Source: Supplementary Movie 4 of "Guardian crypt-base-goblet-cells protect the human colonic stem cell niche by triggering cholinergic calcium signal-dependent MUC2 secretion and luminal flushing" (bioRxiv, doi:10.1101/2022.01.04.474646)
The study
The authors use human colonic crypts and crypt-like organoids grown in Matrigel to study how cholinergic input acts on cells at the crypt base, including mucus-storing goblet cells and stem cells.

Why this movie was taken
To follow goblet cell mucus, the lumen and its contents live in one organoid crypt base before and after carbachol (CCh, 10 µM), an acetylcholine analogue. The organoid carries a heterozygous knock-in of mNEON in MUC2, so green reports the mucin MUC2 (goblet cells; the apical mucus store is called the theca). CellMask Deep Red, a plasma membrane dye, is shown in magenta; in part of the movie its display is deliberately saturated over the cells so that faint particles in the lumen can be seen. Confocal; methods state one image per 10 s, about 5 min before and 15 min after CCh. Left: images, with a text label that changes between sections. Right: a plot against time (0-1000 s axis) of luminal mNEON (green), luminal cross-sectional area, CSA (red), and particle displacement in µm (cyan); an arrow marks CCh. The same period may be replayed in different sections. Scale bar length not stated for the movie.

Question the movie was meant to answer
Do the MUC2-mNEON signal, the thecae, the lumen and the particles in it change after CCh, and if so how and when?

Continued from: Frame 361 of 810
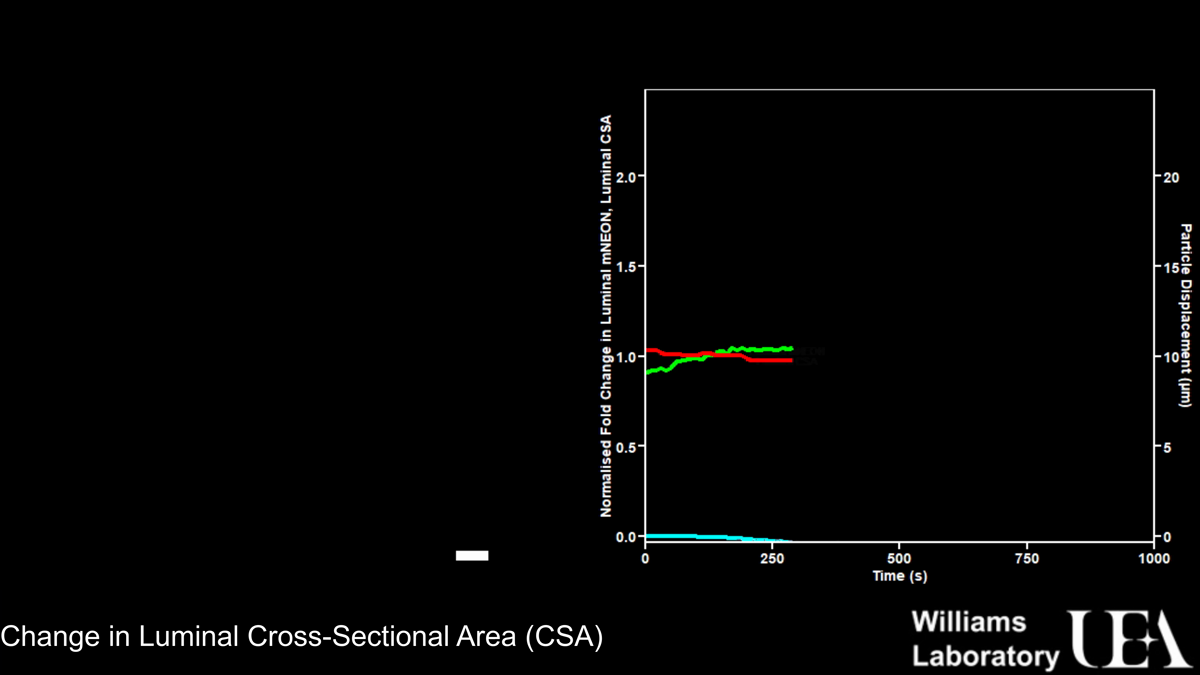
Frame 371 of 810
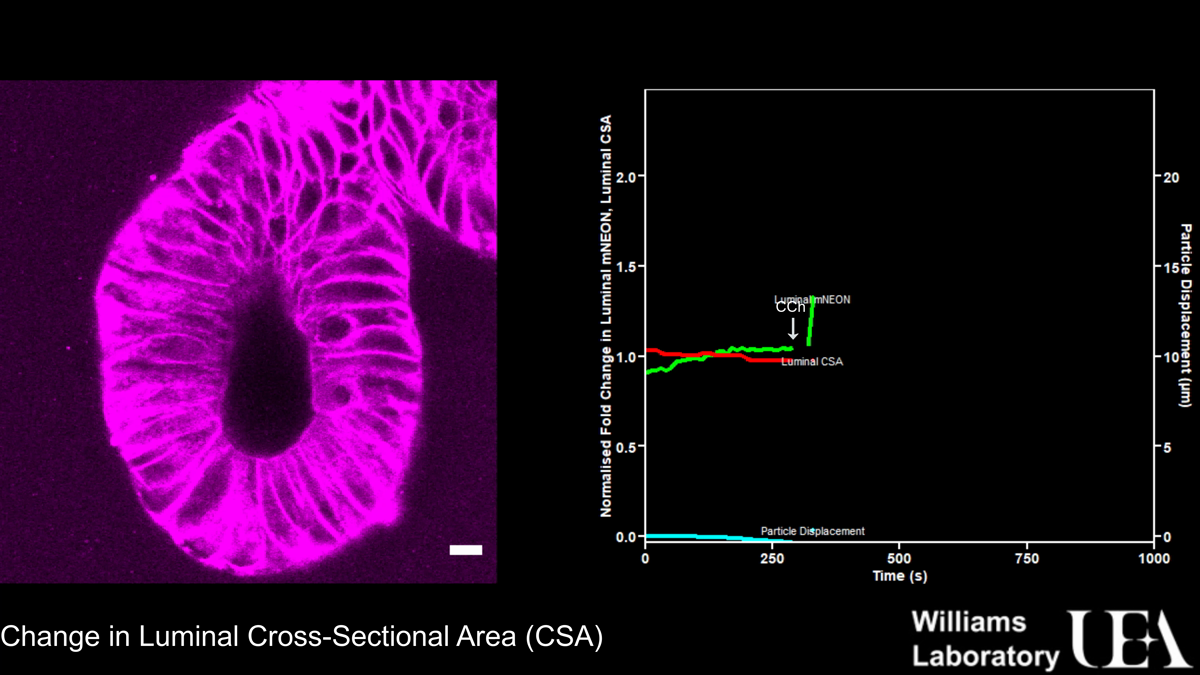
The crypt base has begun releasing mucin without obvious fluid-driven expansion. When its membranes reappear about 40 s after CCh, luminal MUC2-mNEON is again at 1.33, yet the lumen is a modest pear-shaped space walled by tall cells. It is about a fifth larger than just before the gap, but mainly because its upper taper has reopened. Its cell profiles match those seen at about 90 s of baseline, when the lumen was about the same size, so this is a change of plane and not early swelling. The CSA trace still stops near 0.97. This fits granule fusion starting first, with chloride-driven water entry and mucin hydration probably needing longer to accumulate enough volume to stretch the wall.

CellMask still outlines an unbroken epithelium around a dark lumen, so early secretion shows no sign of opening the barrier to dye. Two rounded profiles lie in the right wall near the lumen, and neither visibly opens into it. The upper oval is smaller than at the end of baseline and the lower one is distinct again, as expected if the tissue has slipped back through the section. The mNEON step should therefore be judged against the matching early-baseline plane, where the lower lumen was darker than it is now.

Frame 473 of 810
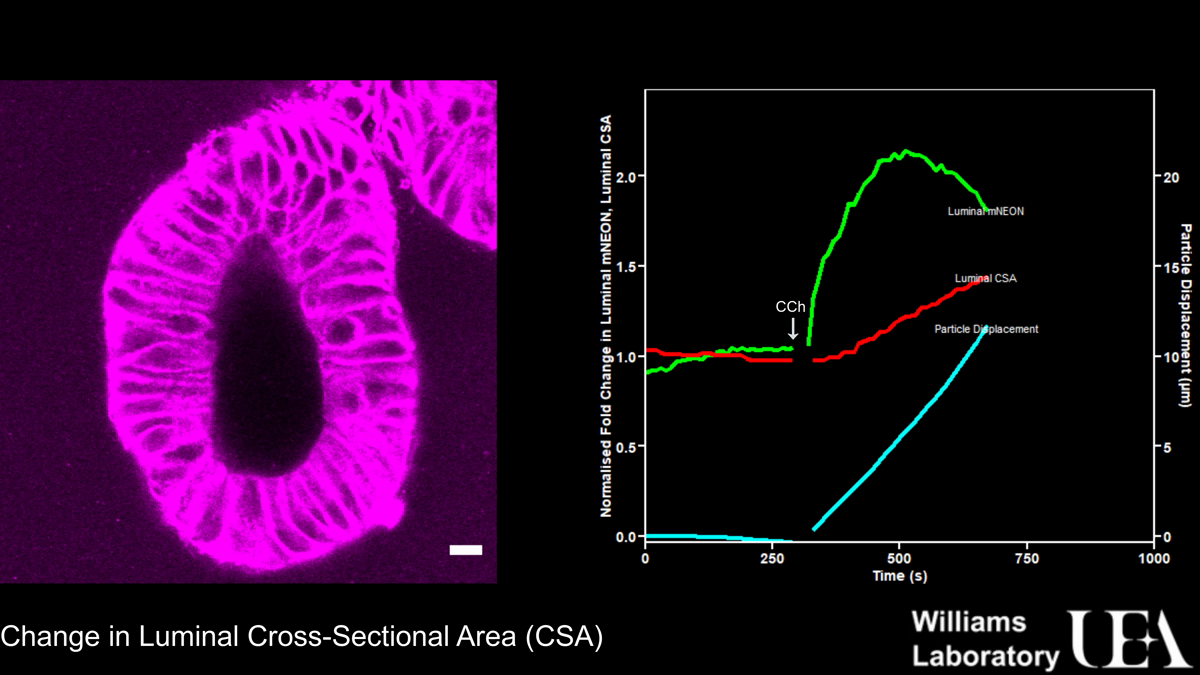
The crypt base is enlarging its lumen at the expense of its cells. CellMask shows the lumen widening and lengthening while cells in the lower and side walls become roughly 10-20% shorter, which answers my earlier question of shortening versus outward push. The basal outline does not move outward: it draws in by about 3-4% of its area by 450 s, then creeps part of the way back. The wall's own area in this plane falls by about a tenth, most of it by 450-500 s. That fits cells losing volume as theca mucin, salt and water leave them. Luminal pressure flattening cells against the Matrigel could add to the shortening later, but does not explain a base that first retracts.

CSA resumes at 0.97, stays flat to about 360 s, then climbs gradually to 1.43, which favours fluid accumulation over a focus step. Some gain at the upper tip, where obliquely cut cells give way to open lumen, may still be section drift.

The oval profile in the right wall enlarges by about 360-390 s, then narrows without visibly opening, so it cannot be called a discharging theca. The wall stays continuous and the lumen dark, so expansion shows no sign of breaking the seal.

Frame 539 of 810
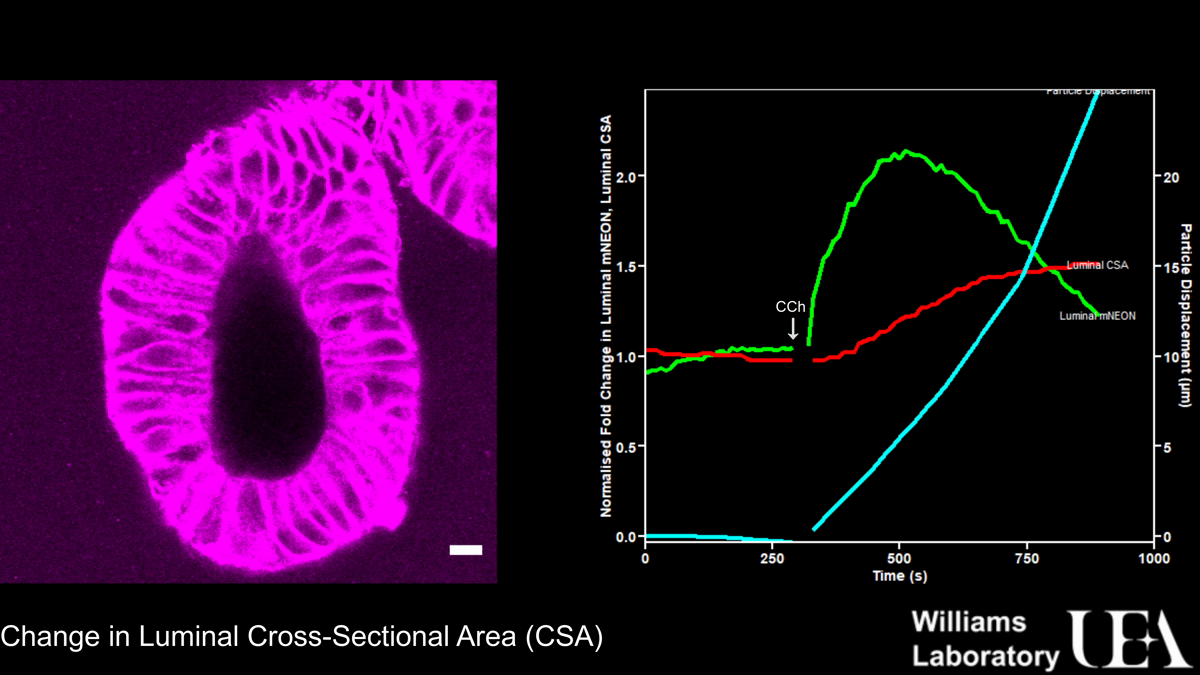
The crypt base has stopped enlarging appreciably, and its lumen is held near its expanded size while the particle trace keeps climbing. Luminal CSA bends at about 690-700 s and gains only from 1.44 to 1.51 by 890 s, and CellMask shows just slight widening low in the lumen with little further shortening of the wall cells. The wall's area in the plane stays at its reduced value, so the cells do not visibly recover their lost volume, while the basal outline creeps outward by only about 1-2%. Fluid entry is probably now nearly matched by outflow toward the upper lumen, or by wall resistance and slowing secretion. Particles still travelling, at roughly 0.07 µm/s after 745 s, favour ongoing flow over a lumen that has simply stopped secreting.

Most cell profiles keep their positions, so section drift is small here and is unlikely to explain the fall in luminal MUC2-mNEON from 1.8 to 1.2; mucin clearance gains support, though bleaching remains possible. The wall stays continuous in this plane and the lumen dark, so leakage through a torn epithelium looks unlikely.

CSA slows about 50 s before the particle kink at 745 s, so expansion and particle speed do not change together.

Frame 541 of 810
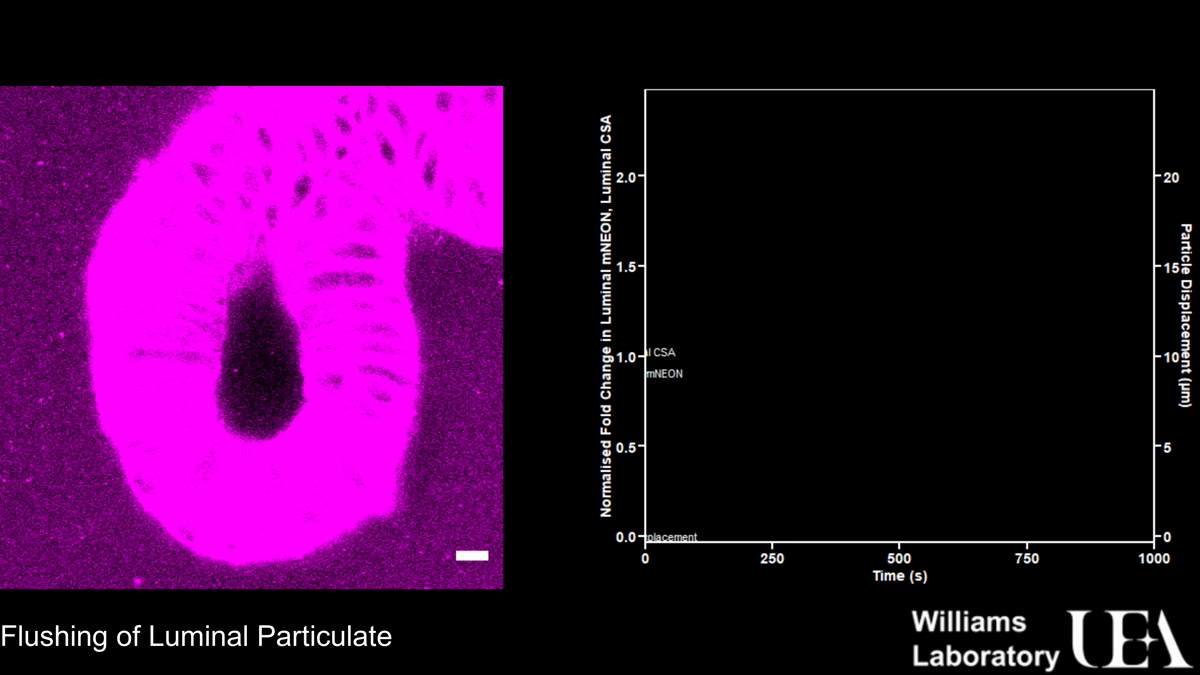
The crypt base is back at rest: the plot has restarted at 0 s, so the narrow lumen is the pre-CCh state replayed and not a collapse of the expanded one. CellMask is now displayed at saturation over the wall, which hides cell borders and thecae but exposes faint material inside the lumen. One small speck stands out low in the lumen, near its left wall; others are too close to the noise to call.

Because it binds a membrane dye, the speck is probably shed membrane or a cell fragment rather than mucin itself. It can serve as a passive tracer, although if it is caught in mucus it would report mucus movement as well as fluid flow. Its direction after CCh will test my idea that contents are carried toward the upper lumen, which displacement alone cannot show.

Even at this gain the lumen stays darker than the medium outside, strengthening the case for a sealed epithelium at rest.

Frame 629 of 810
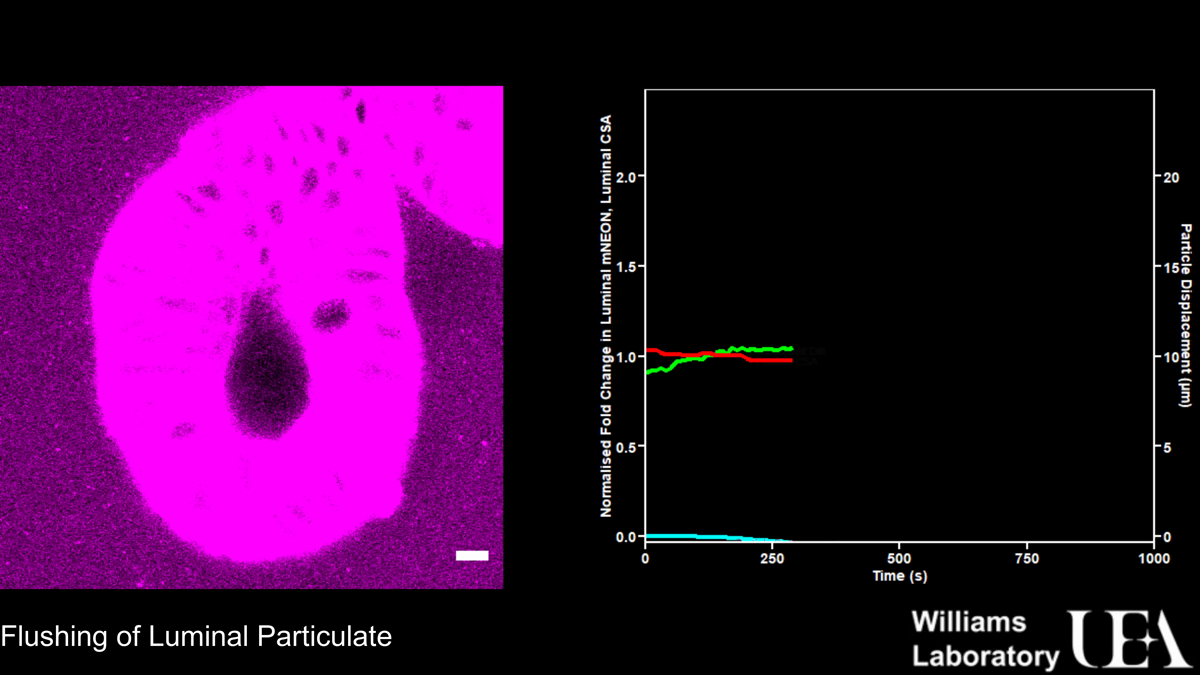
The resting crypt base shows no sustained flushing: no particle travels up the lumen, and displacement only dips a few tenths of a micrometre below zero after about 100 s. With so little fluid apparently being secreted, luminal contents have little to carry them, and this slow dip could be residual tissue drift rather than flow.

The speck I proposed as a tracer stays in place and fades out between about 80 and 130 s, so it probably left the optical section. Two fainter specks on the midline of the lower lumen are better resting tracers. The one nearest the base stays almost still from the start and the other from about 80 s, and both remain faintly visible into the later baseline. Luminal particles are thus few and static before CCh. The dye-poor oval in the right wall appears over the same period, is distinct by about 145 s, then continues to grow. That gradual arrival favours a section shift over a cell rounding up for mitosis.

The lumen stays darker than the medium with its contrast stretched, so any dye leak across the resting epithelium is slight. Steady, directional particle movement after CCh would therefore stand well clear of this baseline.

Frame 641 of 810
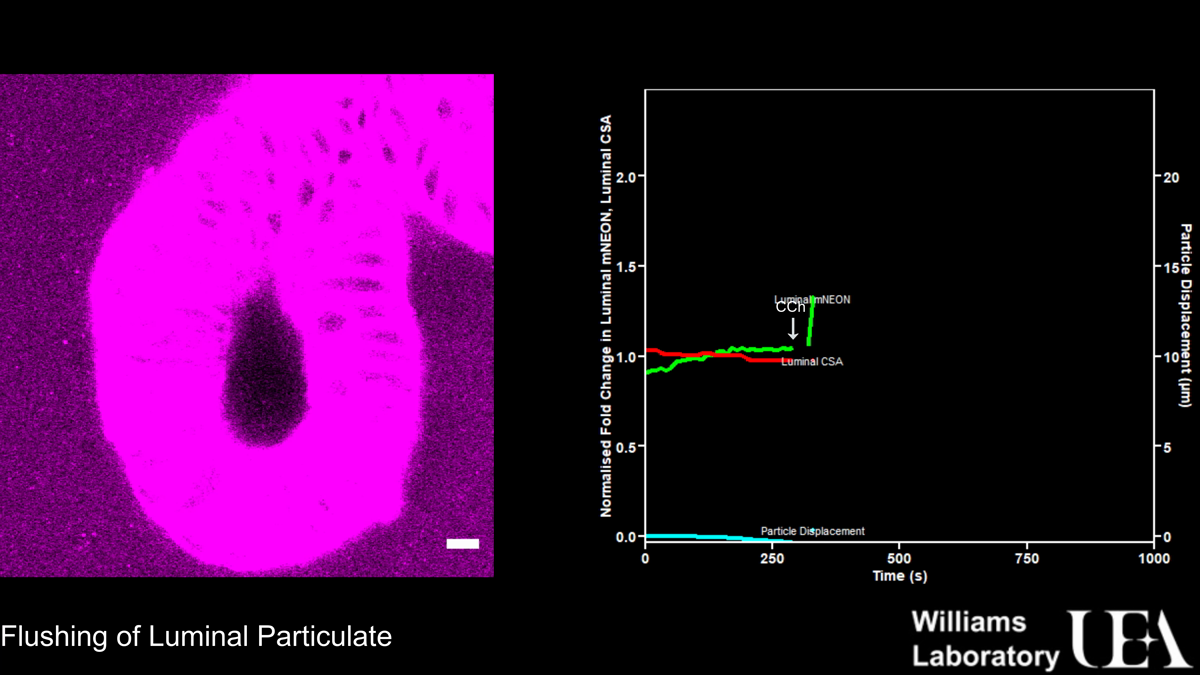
The crypt base is about 40 s into CCh, with mucin release apparently under way but no visible flushing: luminal MUC2-mNEON again reaches 1.33, while the displacement trace shows no readable rise yet. Two faint midline specks in the lower lumen lie almost where a similar pair lay during baseline, so they are probably the same ones and have not been carried off. If granule fusion has begun, bulk fluid flow has not visibly followed in this plane.

The lumen looks slightly longer, mainly because its upper taper reopens, but this is probably not early fluid expansion. Over the same gap the whole organoid shifts in the field, the oval in the right wall shrinks and fades, and basal profiles become clearer beside it. CCh addition probably nudged the tissue back toward its early-baseline plane, so part of the mNEON difference from the end of baseline may be sampling. Particle travel must therefore be judged relative to the wall.

The lumen remains darker than the medium, so the epithelium still appears to exclude dye.

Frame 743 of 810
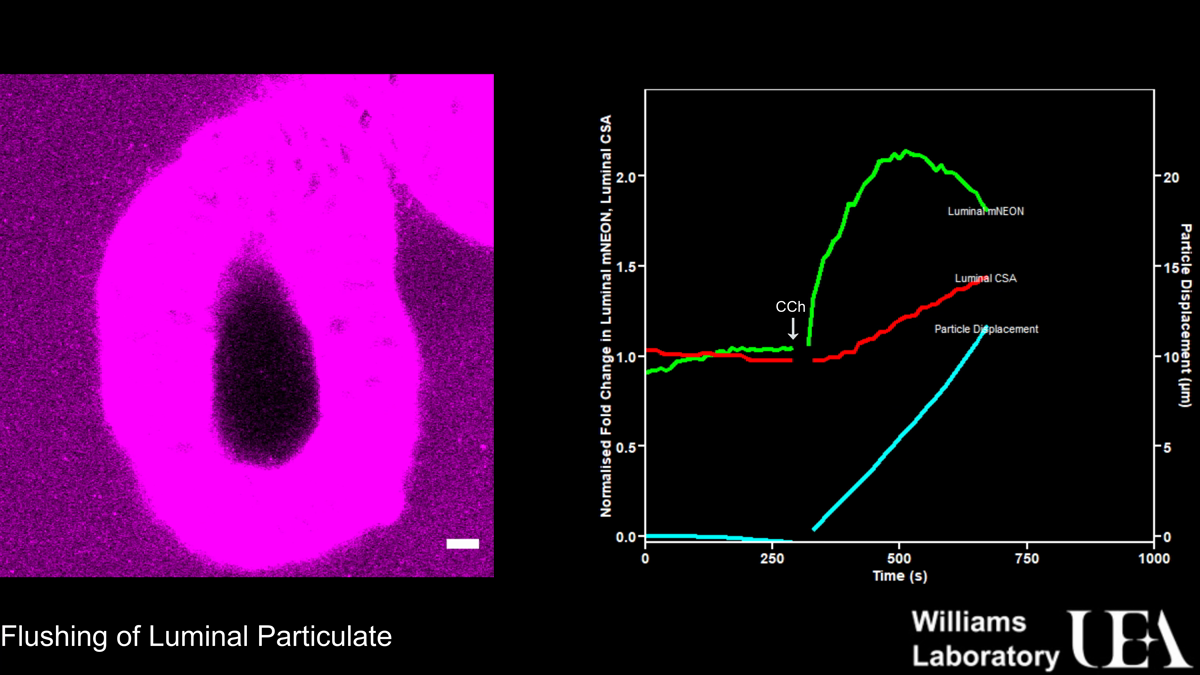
The crypt base now flushes its lumen: dye-labelled specks stream together from the blind base toward the upper end. Two midline specks at first barely move, slipping slightly toward the base as it retreats. They turn by about 430 s, when luminal CSA is already near 1.08, and then climb steadily. By 670 s the leading one has travelled about a sixth of the lumen's length and the one nearer the base about half as far, while a speck beside the left wall lags further behind.

The pattern points to secreted fluid. Specks farther from the base move faster, as expected if the whole wall adds fluid that leaves at the upper end, and the midline outruns the wall, as in laminar flow. A stretching lumen contributes, since the base recedes, but cannot by itself carry specks upward relative to the wall cells. Flow continues after luminal MUC2-mNEON starts falling at 510 s, so fluid secretion is probably its main later driver, rather than the mucin burst itself.

The displacement trace, which reaches 2 µm by 380 s and speeds up from about 0.03 to 0.04 µm/s, runs ahead of the specks that can be followed here. Mucin release thus precedes visible flow, but flow cannot be shown to precede expansion. The lumen stays darker than the medium throughout, again suggesting a sealed wall.

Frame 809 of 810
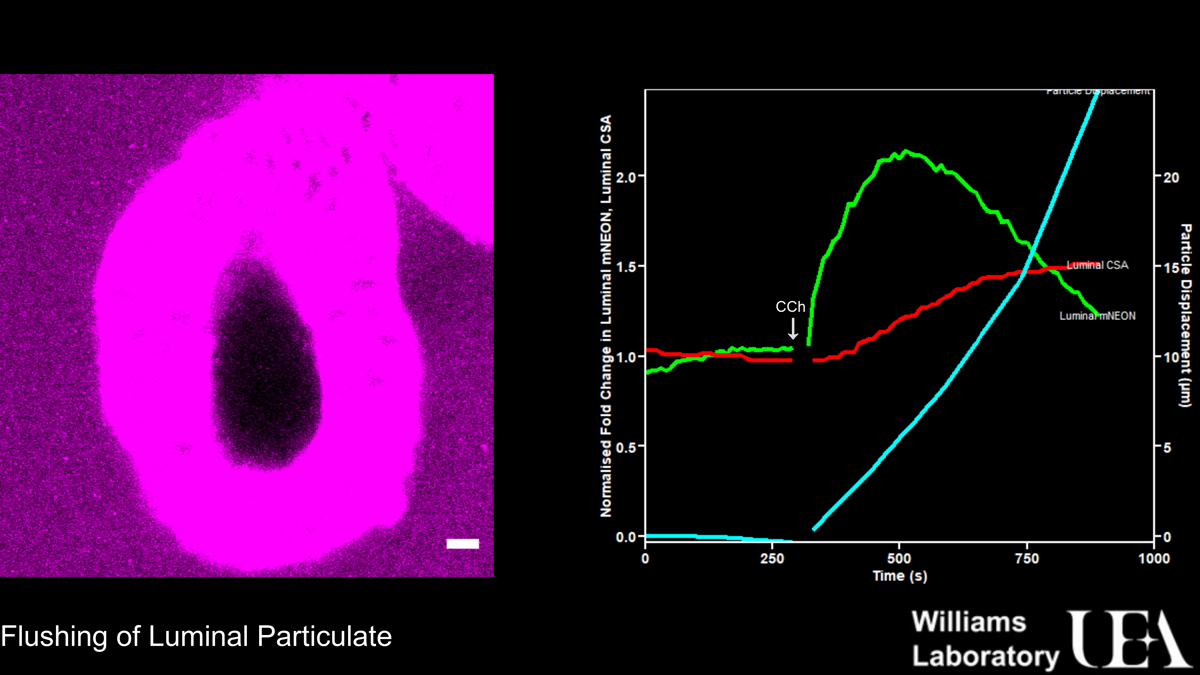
The crypt base keeps flushing its lumen after it has almost stopped swelling. One midline speck can be followed from 670 to 890 s as it climbs about a fifth of the lumen's length toward the upper end, while CSA gains only about 5%, or 2-3% in linear size. The wall hardly shifts, so neither stretching nor tissue drift explains this travel. Continued fluid secretion, balanced by outflow beyond this plane, probably does. A speck beside the left wall again moves several times more slowly, as expected for laminar flow.

The midline speck speeds up as it leaves the base, with its steepest gain near 740 s. That matches the step in the displacement trace from roughly 0.04 to 0.07 µm/s. Part of the gain comes from its position, since more wall feeds the flow behind it. But it also moves about a third faster than the leading speck did at the same distance from the base at 600-680 s, so flow is not fading as CSA plateaus. Flow at this pace could remove much of the luminal MUC2-mNEON lost in this period, though bleaching may help.

Overall, CCh is followed by mucin release, then lumen expansion and upward flushing, then mucin loss to about 1.2, close to baseline drift. The dark lumen still suggests a sealed epithelium; a single organoid and the lack of a vehicle-treated control remain limits.

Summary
The crypt base is a continuous epithelium in which goblet cells store MUC2 in apical thecae beside MUC2-negative cells. At rest (0-290 s) luminal mNEON drifts from 0.9 to 1.04, CSA slips from 1.03 to 0.97, and the few luminal particles stay still. After CCh at 290 s, luminal mNEON reaches 1.33 by about 330 s and peaks near 2.1 at 510 s. Nearly every theca shrinks, by about a tenth to more than half. This fits granule exocytosis, in other work triggered by muscarinic calcium signals (PMC8593611). CSA rises from about 360 s, reaches 1.44 by 690 s, then nearly plateaus at 1.51. Wall cells shorten and the wall loses about a tenth of its area in the plane, so mucin and fluid probably leave the cells to fill the lumen. From about 430 s, visible specks stream from the base toward the upper end, and the flow continues to 890 s. By then mNEON has fallen to about 1.2, probably because fluid carries mucin out of this plane. The lumen stays dark to CellMask, suggesting an intact seal.

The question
Largely answered for this organoid. After CCh, luminal MUC2-mNEON rises within about 40 s and later falls (frames 101, 203, 269). Thecae shrink unequally (frames 203, 269), although saturation, bleaching and section drift blur the amount. The lumen expands after a lag of about 70 s (frames 473, 539). Specks that were static at rest move up the lumen, faster at the midline than beside the wall (frames 743, 809). The plotted displacement climbs from about 330 s, earlier than the specks that can be followed. The mechanism is not shown: no theca is seen opening, and fluid secretion is inferred from flow and cell shrinkage. Tissue moved during CCh addition, and a single organoid without a vehicle control limits attribution to CCh.

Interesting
Goblet cells respond unequally: neighbouring thecae lose from about a tenth to more than half of their bright area, and some turn patchy. They may differ in maturity, receptor level or calcium response. Confidence is moderate, given drift and saturation. Unsaturated 3D imaging with a calcium sensor, followed by staining for goblet subtypes, would test this.

The lumen grows inward: wall cells become roughly 10-20% shorter while the basal outline first retracts by 3-4%. This favours cell volume loss through secretion over flattening against the Matrigel. Confidence is moderate, since one plane cannot give volume. Measuring cell volumes in 3D, with chloride secretion blocked or the gel softened, would separate these.

Flow grows with distance from the blind base and persists after lumen size plateaus, so the whole wall probably secretes and lumen size is a poor readout of flow. Confidence is high for direction, moderate for distributed secretion, because few specks were followed. Inert beads microinjected into the lumen and tracked in 3D, with NKCC1 inhibited or atropine added, would test it.

